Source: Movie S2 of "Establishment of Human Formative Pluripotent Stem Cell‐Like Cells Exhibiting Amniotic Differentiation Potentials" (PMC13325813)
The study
The authors culture human pluripotent stem cells in a 3D Matrigel system, aiming to obtain cells in a formative state (between naive and primed pluripotency), called hfPSC-LCs, and test which lineages they can form.

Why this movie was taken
It is part of the mesoderm differentiation test. hfPSC-LCs were put through a cardiomyocyte induction protocol (timed Wnt activation with Chir99021, then XAV939, in RPMI/B27 medium). The resulting cells were loaded for 1 h with Fluo-3 AM, a calcium dye (green, brighter when intracellular calcium rises), washed, and filmed live on an Andor Dragonfly confocal microscope. Single panel, green channel only. The parental line is not stated for this movie. 480 frames; the printed time-of-day clock runs from 15:14:37.828 to 15:17:07.223, about 149 s in all, so roughly 0.31 s per frame if evenly spaced. Scale bar 50 µm.

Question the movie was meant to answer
How does the calcium signal in these cells behave over time, and where in the field?

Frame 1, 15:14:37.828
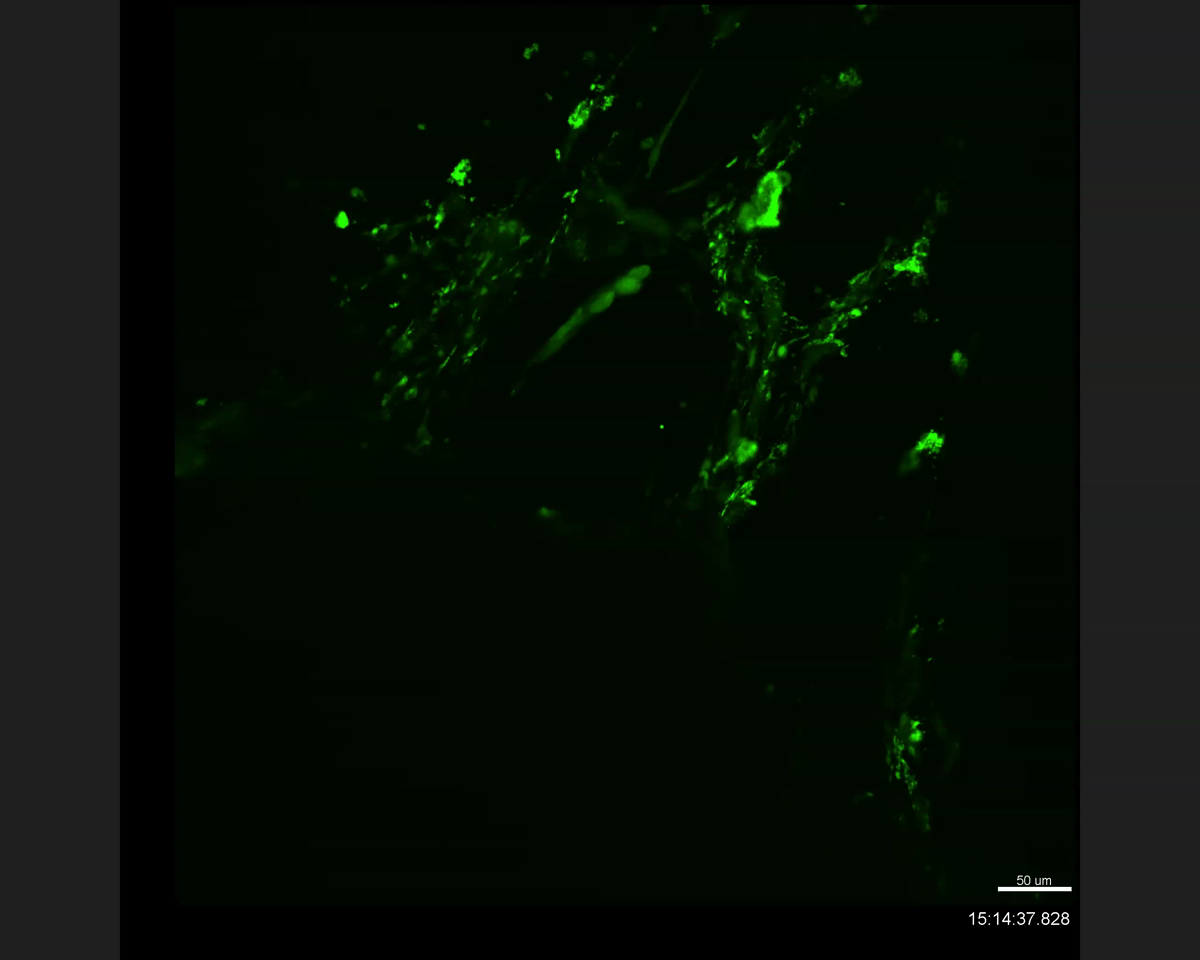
These cells come from hfPSC-LCs taken through timed Wnt activation and then inhibition, a sequence that steers mesoderm toward heart muscle. In a working cardiomyocyte, each action potential opens L-type calcium channels, and the entering calcium triggers further release from the sarcoplasmic reticulum through ryanodine receptors. SERCA and the sodium-calcium exchanger then clear it, and gap junctions pass the excitation to neighbours. Stem-cell-derived cardiomyocytes are usually immature, often pace themselves and depend heavily on calcium entry. The movie asks whether these cells produce such transients, and whether they share them.

At the start, the cells form branching strands with large dark areas between them. Fluo-3 fills one slender structure about 120 µm long smoothly, including its rounded swellings, as expected for dye free in the cytosol; it could be one cell or several in a row. Along the strands the signal is instead broken into bright grains and short rods, probably dye trapped in organelles such as mitochondria, or held in debris. The brightest clumps may be calcium-overloaded or dying cells. Because Fluo-3 brightness also depends on loading and cell thickness, this single frame cannot separate resting from active cells, and cardiac identity remains to be shown.

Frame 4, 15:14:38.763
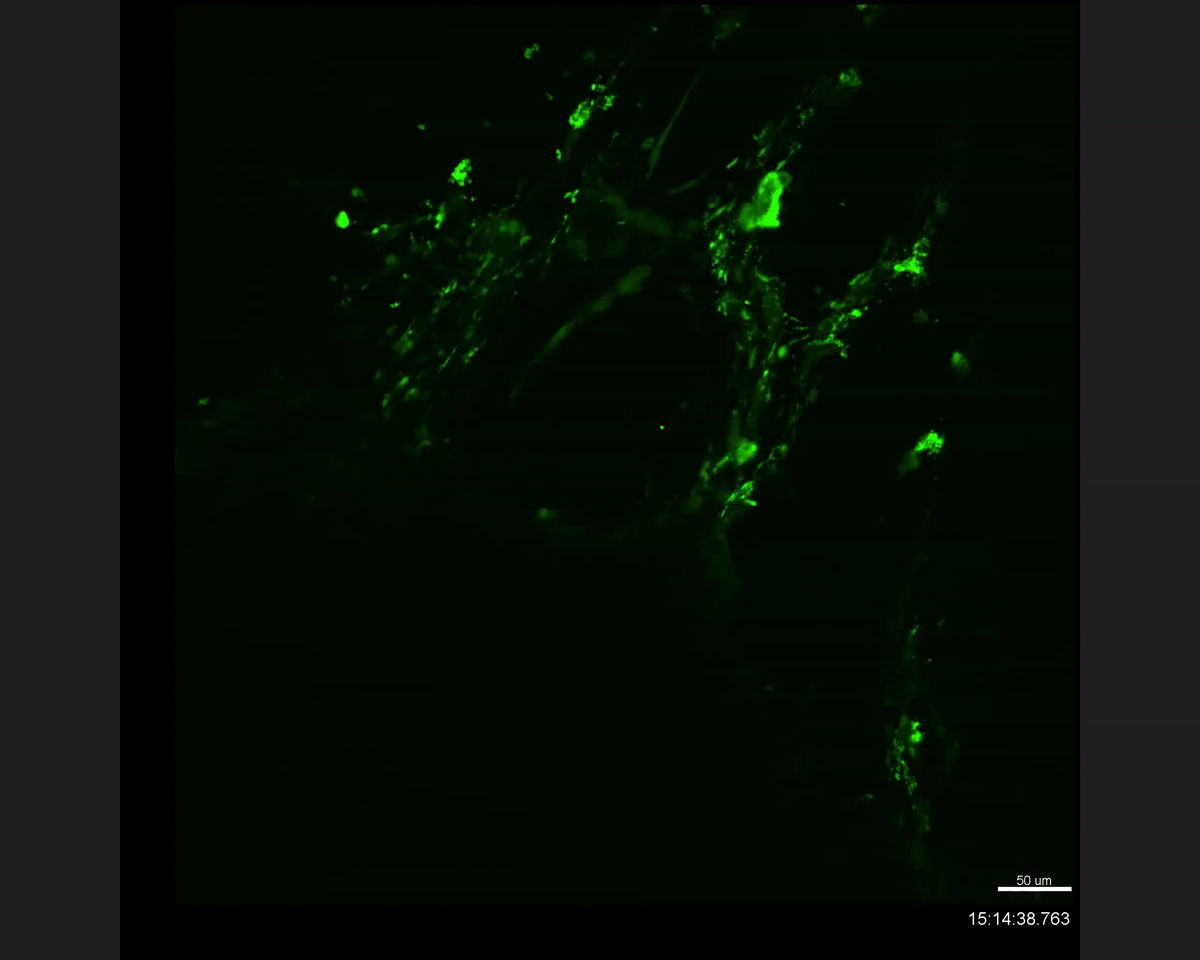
These cells do produce brief calcium transients, and they do not all peak together. The slender structure was already high at the start and dims over the next 0.9 s, as do cells at the left margin. This fits SERCA and the exchanger clearing calcium after an earlier release. At about 15:14:38.45, well into that decline, a previously dim arc of cells and the rounded cells at the foot of the branching strand brighten within one frame interval, then largely fade by 38.763. The two groups may have separate pacemakers, or weak coupling may delay conduction.

As the arc brightens, nearby tissue shifts by several micrometres and springs back. The displacement is uneven, small or absent at the far left, so it looks like a contraction rather than stage drift. It may also carry the arc through the focal plane and exaggerate its flash. The grains in the strands move but keep their brightness, supporting trapped dye or debris.

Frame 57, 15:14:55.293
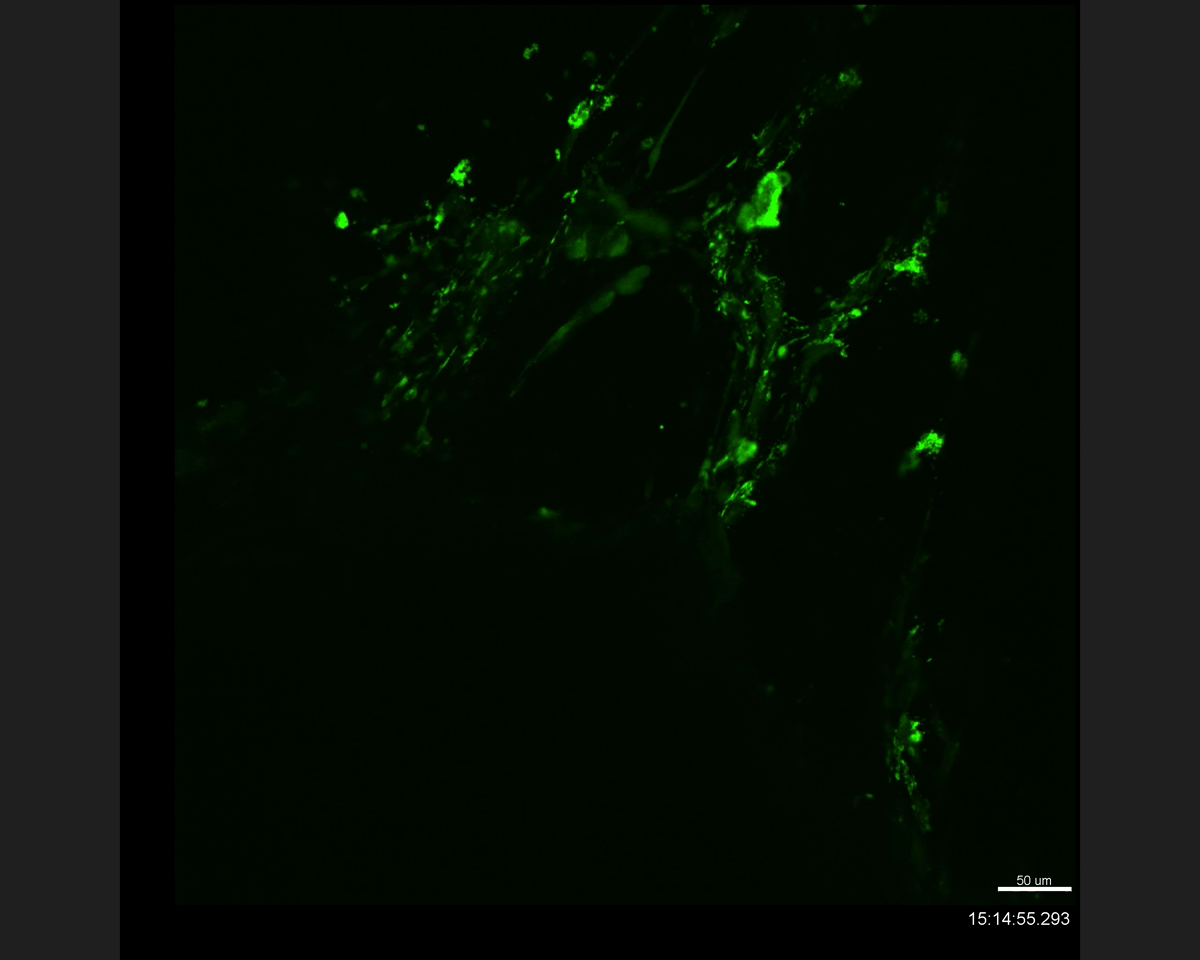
Several groups of cells now beat repeatedly, each at its own pace, so excitation is not shared across the field. The arc and foot fire six more times by 15:14:53.1, every 2.2–2.5 s, and the two rounded cells toward the left margin fill with them each time. The slender structure fires about every 1.4 s and the left-margin cells about every 1.7 s. Faint cells at the end of the separate strand beyond the foot repeat about every 2 s.

The pair of rounded cells beside the upper end of the slender structure fires rarely, near 15:14:42.2, 50.9 and 55.3, and takes 2–3 s to empty. Slower SERCA or exchanger clearance could explain this. The short cell above the pair brightens modestly with it, which suggests local coupling, but the slender structure is at its low point at 15:14:55.293, so it does not share this rise.

At 15:14:43.4 the foot is still about half-filled although the tissue is within about 1 µm of rest. Motion through focus therefore cannot explain all of its signal. The strand grains and brightest clumps show no comparable flashes, as expected for trapped dye or unresponsive cells.

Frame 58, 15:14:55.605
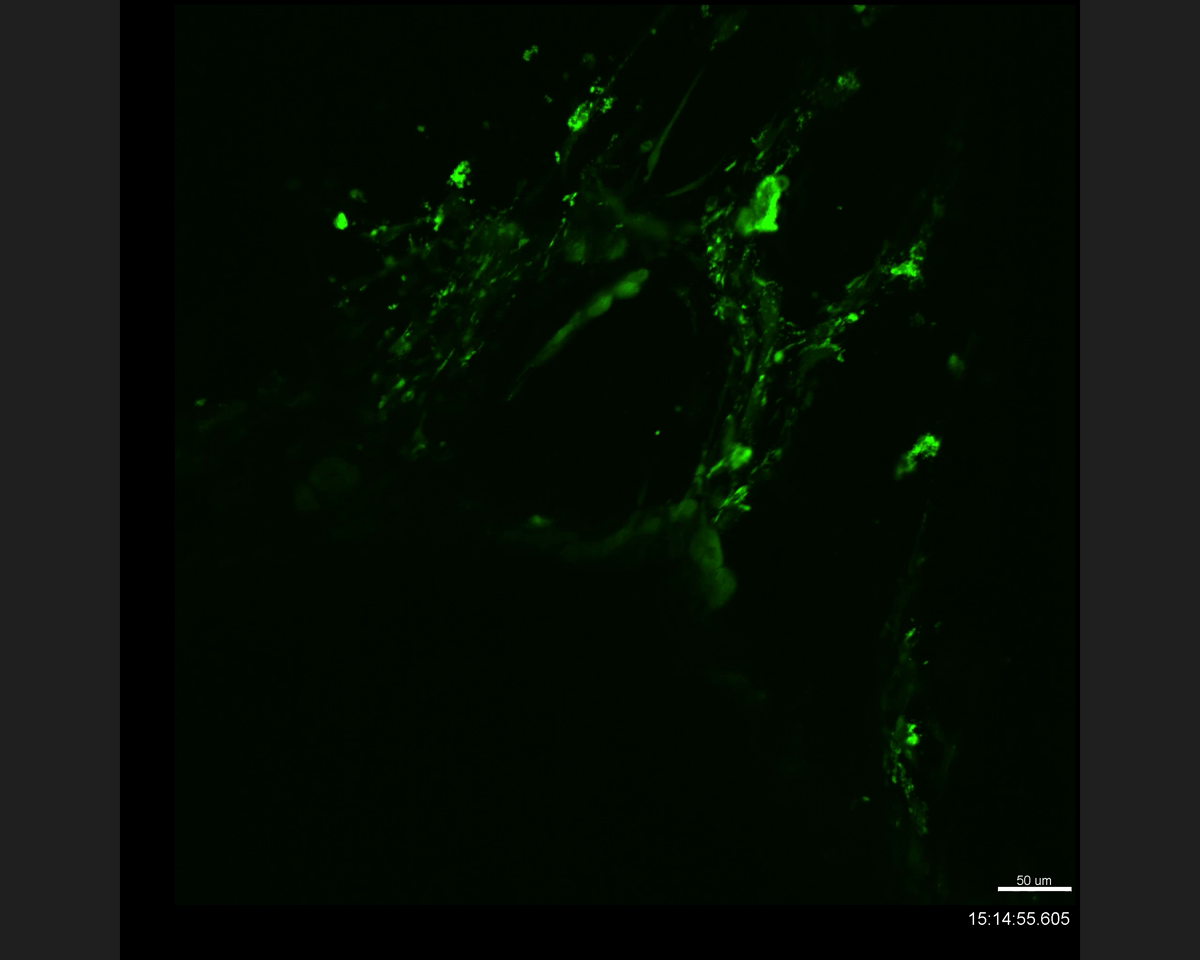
The arc and foot cells fire again, about 2.5 s after their previous beat, so they recover quickly between transients. Both fill from near darkness within one 0.31 s interval, as expected for fast calcium entry and store release, and the two rounded cells between the arc and the left margin fill with them. That shared timing suggests one excitation, probably passed through gap junctions.

The tissue is pulled again, by about 7 µm at the arc and 5 µm in the nearby strand but only about 1 µm in the strand cells farthest away. That gradient supports contraction, probably driven by the arc or cells near it, although motion through focus may add to the brightening.

The slender structure rises from its low point just as the pair beside it begins to fade, so their transients are offset, which argues against one tightly coupled group. It rises with the arc here, whereas at the start it was dimming when the arc fired. This variable timing favours separate pacemakers or intermittent coupling over a fixed conduction delay.

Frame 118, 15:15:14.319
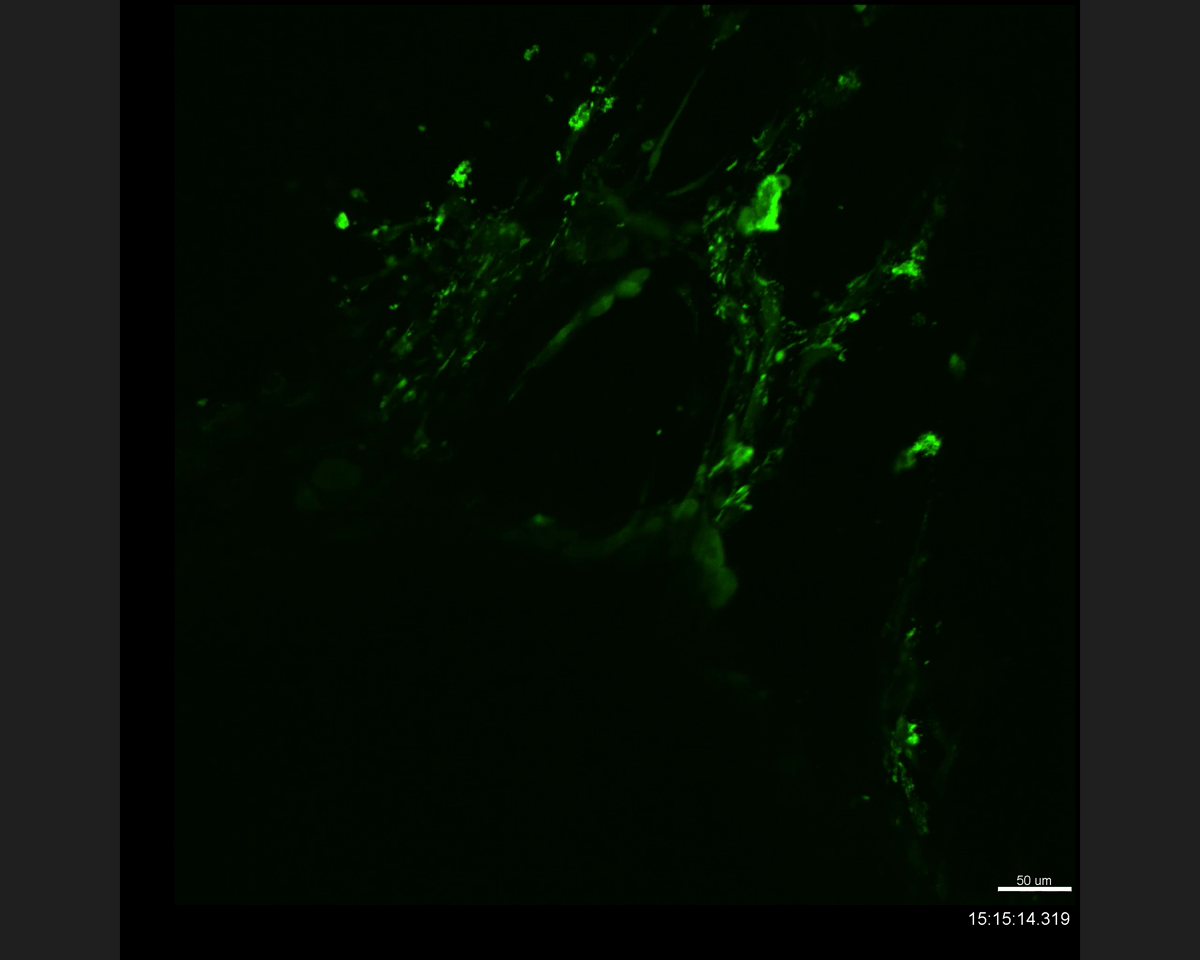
The arc and foot cells beat steadily: they empty and refill with calcium eight times by 15:15:14.319, at intervals of 1.9–2.8 s averaging about 2.4 s. These are repeatable transients with full recovery, not a progressive overload. The two rounded cells toward the left margin fill on every one of these beats, so a shared excitation is likely.

The slender structure fires 13 times in the same stretch, about every 1.35 s. Its peaks fall before, with and after those of the arc; at 15:15:14.319 it is already declining as the arc peaks. This sliding relation favours separate pacemakers, or a block between the two, over a conduction delay. It never goes fully dark, perhaps from slower clearance or a higher resting signal. The left-margin cells keep a third rhythm, near 1.7 s.

The rounded pair fires only near 15:15:01.5 and 15:15:07.5, and still holds raised calcium at 15:15:01.843 while the arc is dark. The strand grains move with each contraction but do not flash.

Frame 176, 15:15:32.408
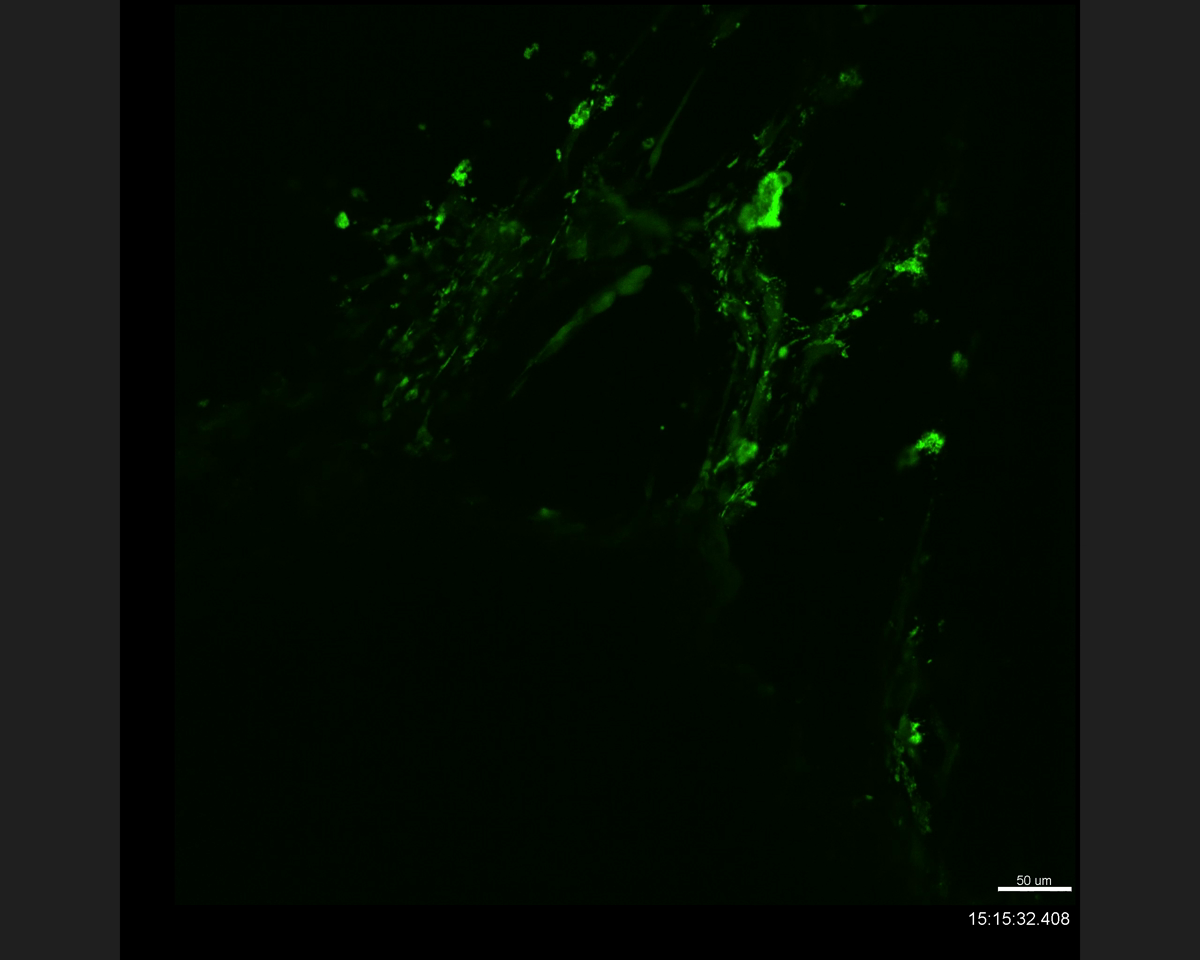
The arc and foot keep beating together, seven more times between 15:15:16.5 and 15:15:30.8 and 1.9–2.8 s apart, while the slender structure fires about every 1.3 s. The two run freely out of step: at 15:15:17.437 and 15:15:29.289 the slender structure is high with the arc and foot almost dark, and at 15:15:23.363 the arc and foot are filled while the slender structure is low. Separate pacemakers, or conduction blocked between them, fit best.

Calcium leads force in the arc region. At 15:15:23.363 the arc and foot are already near their peak but the grain at the arc's edge has moved only about 3 µm; one frame later it has moved nearly 6 µm. Other stem-cell-derived cardiomyocytes also begin contracting only after calcium starts to rise [PMC5754453]. This order is hard to get from focus change alone. The beat near 15:15:30.8 is weak in both calcium and movement, about 2 µm, and by 15:15:32.408 calcium is low and the tissue relaxed.

The rounded pair fires near 15:15:16.2, 21.5 and 30.2, again on its own schedule.

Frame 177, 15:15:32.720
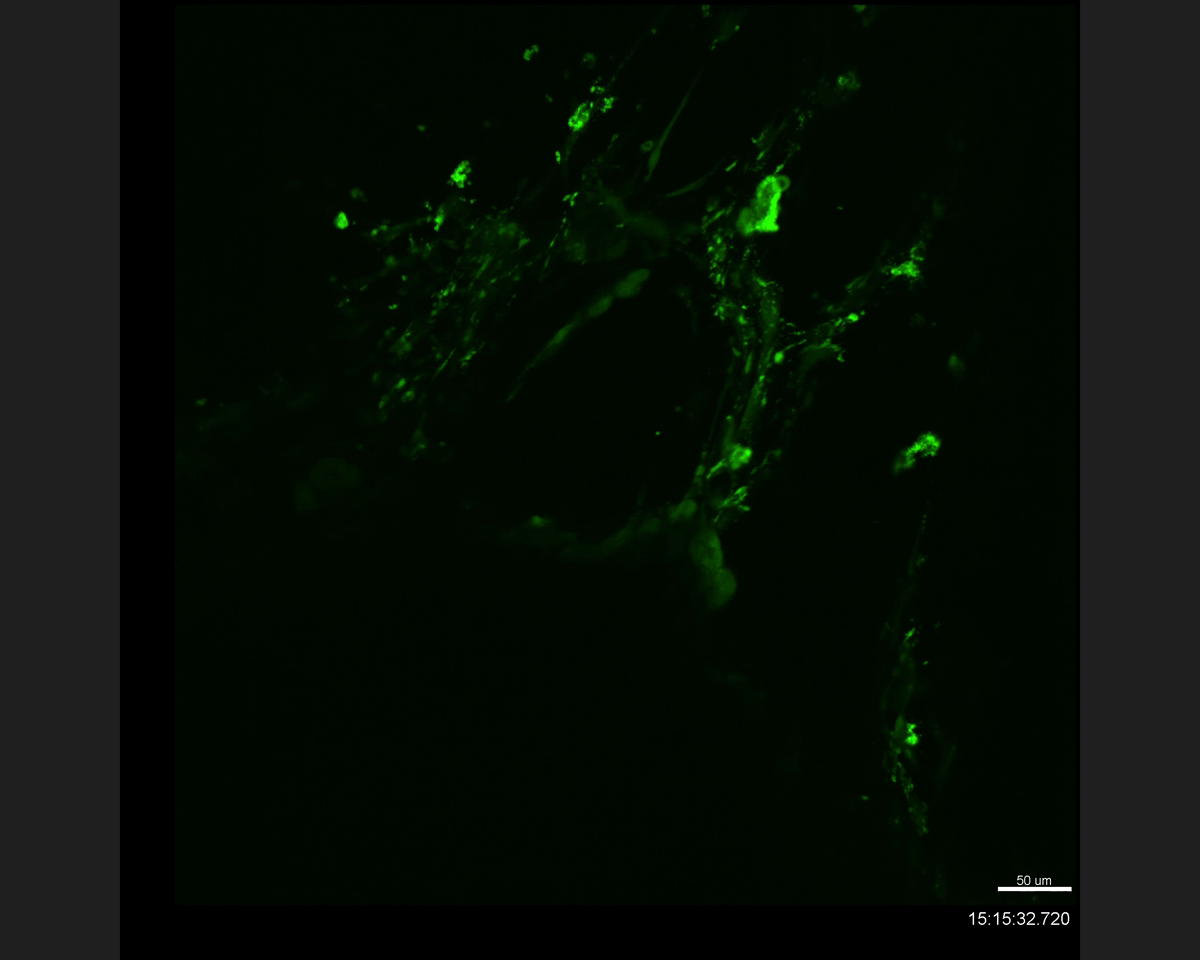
The arc and foot cells have started another transient: both groups go from nearly dark to evenly filled with Fluo-3 signal within 0.31 s, with no visible order between them. One excitation probably reaches both through gap junctions, opening L-type channels and triggering store release. The two rounded cells between the arc and the left margin appear in the same interval, as they did at 15:14:55.605, so they may belong to this group. The slender structure does not join; it stays intermediate or dims slightly, again favouring independent timing.

The tissue is pulled as calcium rises, about 8 µm at the arc, 4–6 µm in the strand and nearly nothing at the far upper left, consistent with calcium-triggered contraction. Some steady clumps at the right change sharpness, so cells also move through focus. The foot cells were already faintly outlined before firing, however, so focus alone is unlikely to explain their flash.

